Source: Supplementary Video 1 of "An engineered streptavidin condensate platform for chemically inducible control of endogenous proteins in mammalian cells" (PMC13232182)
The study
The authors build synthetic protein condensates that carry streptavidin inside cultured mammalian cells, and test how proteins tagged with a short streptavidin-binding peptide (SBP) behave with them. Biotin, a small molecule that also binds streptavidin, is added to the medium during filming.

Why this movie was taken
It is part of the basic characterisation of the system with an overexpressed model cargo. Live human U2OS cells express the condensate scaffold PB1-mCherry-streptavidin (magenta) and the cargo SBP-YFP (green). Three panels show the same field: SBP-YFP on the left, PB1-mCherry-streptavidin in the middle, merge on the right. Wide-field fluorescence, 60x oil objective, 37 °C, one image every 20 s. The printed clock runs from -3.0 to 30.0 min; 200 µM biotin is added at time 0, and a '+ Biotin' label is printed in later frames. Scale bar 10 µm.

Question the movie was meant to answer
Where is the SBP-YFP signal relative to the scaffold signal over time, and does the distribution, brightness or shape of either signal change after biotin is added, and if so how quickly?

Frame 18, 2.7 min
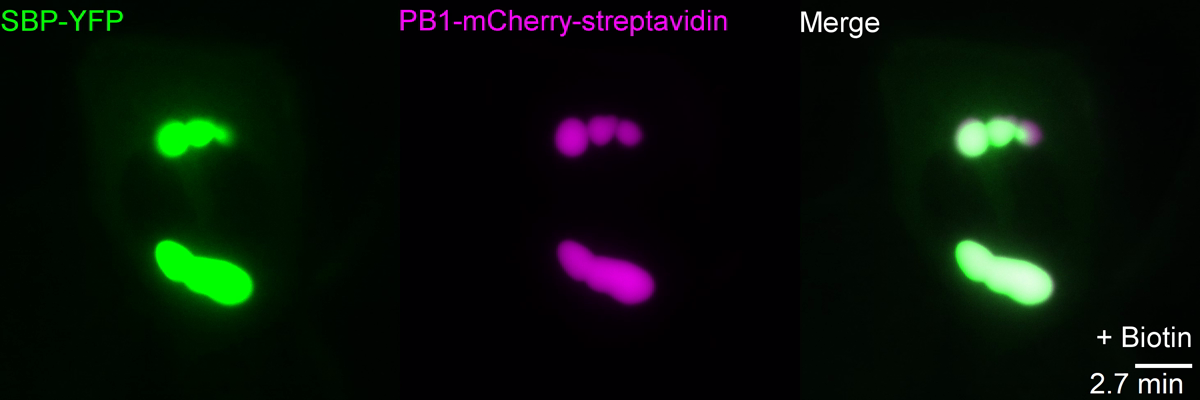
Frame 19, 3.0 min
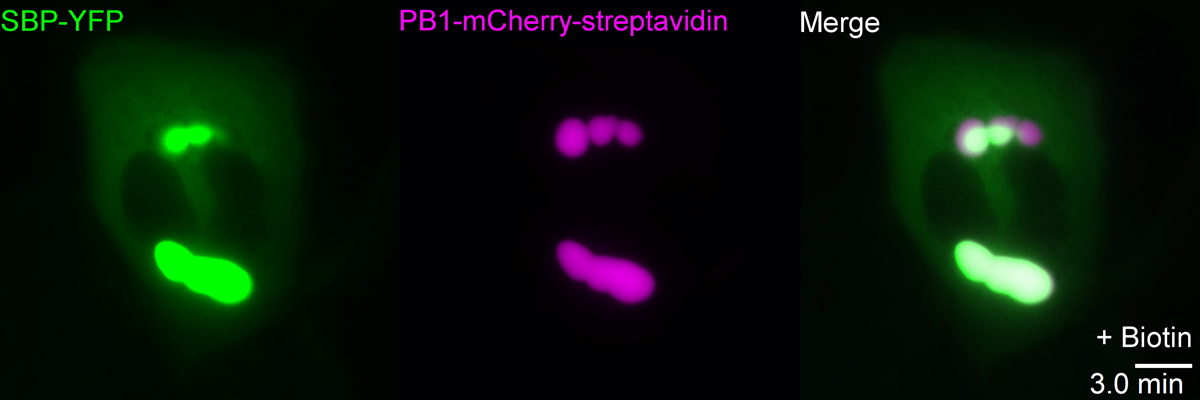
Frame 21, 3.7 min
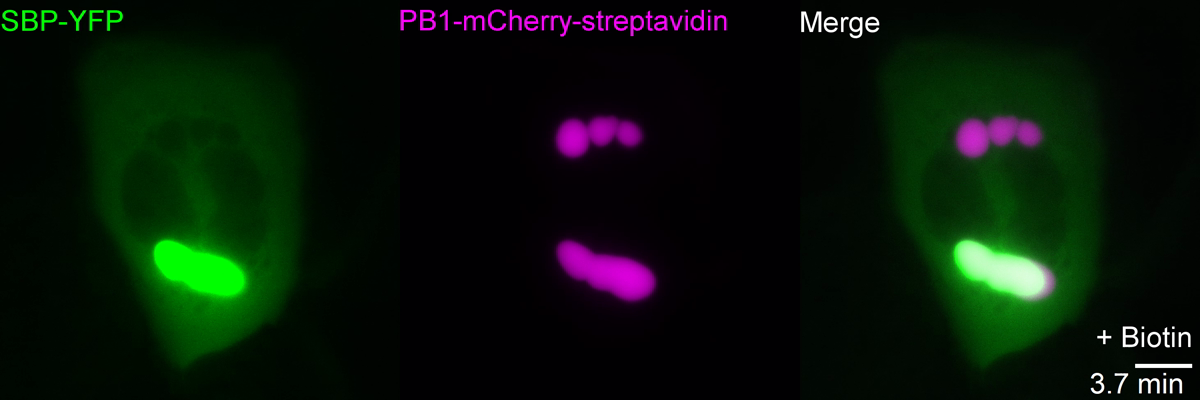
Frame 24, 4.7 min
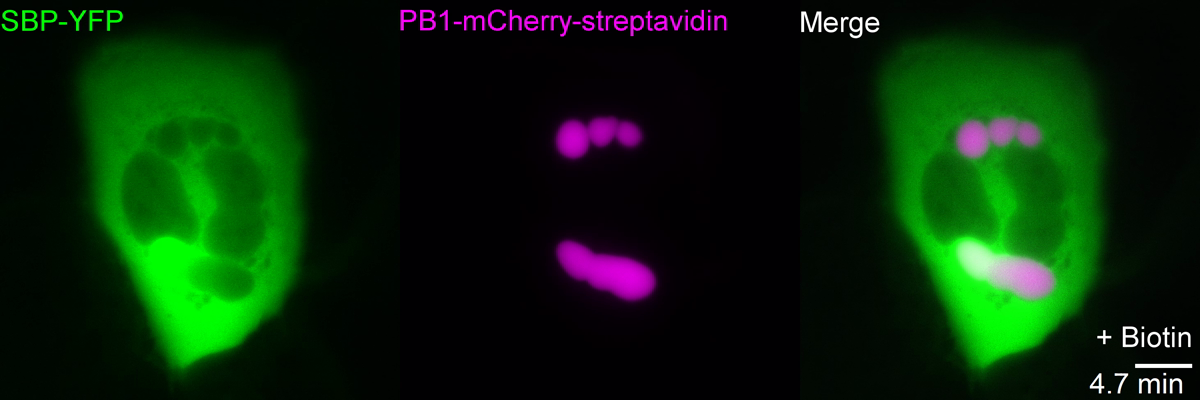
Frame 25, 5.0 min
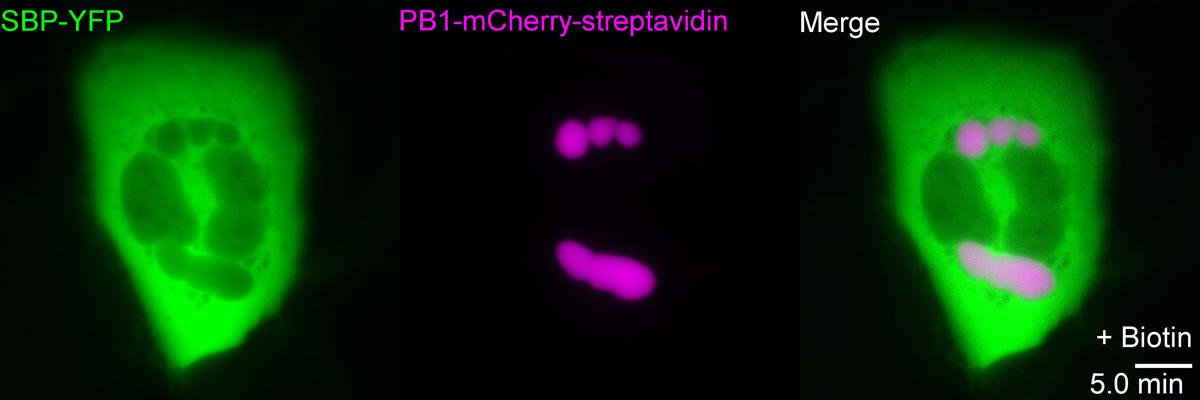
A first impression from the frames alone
The two clusters unload nearly in series, and the larger one starts its main sweep as the smaller one finishes. Seen: the smaller cluster loses its visible SBP-YFP between about 1.7 and 3.3 min. The larger cluster only frays at one end until then. It is swept clean between about 3.7 and 5.0 min, with an edge that accelerates. Established: streptavidin captures biotin almost irreversibly on this time scale. Inference: the clusters may compete for a limited flux of entering biotin. If so, the smaller cluster acts as a sink that protects the larger one until its sites are full, after which the whole flux goes to the remaining sink. That would explain the delayed start and part of the acceleration, and would make the emptied condensate volume a counter of biotin influx. The alternative is that the larger cluster was losing cargo throughout while saturated YFP hid it. Its later visible finish could then simply reflect more cargo per path length.

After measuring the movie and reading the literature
Two protein droplets unload one after the other
In one filmed cell, two streptavidin droplet clusters began losing cargo at about the same time after biotin was added, but the smaller emptied before the larger made its main release; why is untested.

What cannot be settled comes first. Whether one cluster protects the other needs dose series, unsaturated imaging or removal of a cluster, none possible here. The nearest available check went against it: a cell with a single condensate shows the same lag and acceleration.

What is seen, in one cell, is order. When biotin arrives, the smaller cluster loses all saturated YFP by 3.33 min; the larger is still 84% saturated then and empties by 5.0 min. Thresholds do not alter the order, and pixels of equal scaffold brightness release 1-2.7 min later in the larger cluster.

The first reader feared that saturated YFP hid a steady loss. Two unsaturated signals argue against this. Cytosolic YFP rises in two pulses, to 22% of its final value by 3.0 min, only 27% by 3.7 min, then 100% by 5.0 min. Haze around the smaller cluster falls as it empties, while that around the larger shows no large fall before 3.7 min, though a dip of about 10% is not excluded. The larger is not idle: its right margin fades from about 1.7 min, as early as in the smaller, while haze at its left tip grows. The start is shared; only the main release is serial. Growth at the left could be rebinding of displaced cargo, recapture from the smaller cluster, or cytosolic glare.

The account I favour, an untested inference, is that biotin enters slowly compared with the number of sites. Combined scaffold cleared rises nearly linearly (R2 0.98, nine points), and work on RUSH already shows that slow biotin entry and much streptavidin delay release. But the smaller cluster accelerates just as much without a predecessor, so acceleration needs no hand-over, and independent filling with size setting the time is almost as good.

Other movies divide. In the KIF5B cell an isolated small condensate empties before the large one, but the smallest is not first, and its lag beside the large one shows at one time point only. In the rapamycin-induced system 11 of 14 condensates release in the same frame regardless of size. Small-before-large thus holds in one of two testable other movies.

The paper shows this cell in Fig. 1b, including a 3-min frame with one cluster partly emptied, but reports pooled half-times; I found no mention of order or coupling. What remains new is a modest observation: order, and a pause, between two condensates in one cell.

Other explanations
1. Independent filling: each cluster fills from the same free biotin, the larger taking longer because of more sites per surface. For: shared onset; lag and acceleration occur with one condensate. Against: combined linearity, and the Video 2 satellite, both weak. About 35%; not separable from sharing in one cell.
2. Saturated display hid a steady loss from the larger cluster. Against: halo and two-pulse cytosol; the same halo measure detects the smaller cluster's loss. True of its right margin, and an early loss of about 10% is not excluded. About 5% as the full explanation.
3. Geometry: biotin reaches the smaller cluster first. Both are swept from the right, and small molecules cross a cell in seconds (established) unless binding holds them up. About 5% alone.
4. Recapture of freed cargo by the larger cluster, or rebinding ahead of its front. Halo rise of about 20% and cargo leaving later than sites are cleared fit; glare from nearby cytosol fits too. A possible contributor (about 35%).
5. Focus, drift, bleaching: YFP haze fades before biotin (bleaching) but registered mCherry is stable; these cannot give the order.

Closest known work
Nearest: PMC12708715 (opened in passages). In RUSH, biotin enters slowly by SMVT, cells with much hook show longer delays because most sites must fill before release, and membrane-permeable biotin methyl ester removes the spread. Same: slow filling of streptavidin sites delays release. Different: between cells and in the ER. Left as new: only the order and pause between two condensates inside one cell.
PMC12373509 (opened in passages): sharp linear fronts of binding strands invading DNA condensates; in vitro, and the mechanism involves swelling.
PMC6394990 (abstract only): biotin-streptavidin association rates.
PMC13232182 (source, opened): the movie, with pooled kinetics only.
Searches for competition between condensates found nothing closer.

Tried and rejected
Merge panel as a less saturated copy: same scale. Video 7 size test: Spearman 0.31, p 0.27, n 14, against a size order; its condensates are thin and irregular and streptavidin is also diffuse, so it is not a like-for-like control. Video 2 satellite as evidence of shielding: net core at 2.5 min 126 against 73 in the isolated condensate, but 176 against 180 at 2.0 and 28 against 38 at 3.0, so it lags at one time point only, in haze; not relied on. Core and ring values for Video 4 in a check were off-centre and not used; its cytosol was. Halo fit after f21 fails because cytosol dominates.

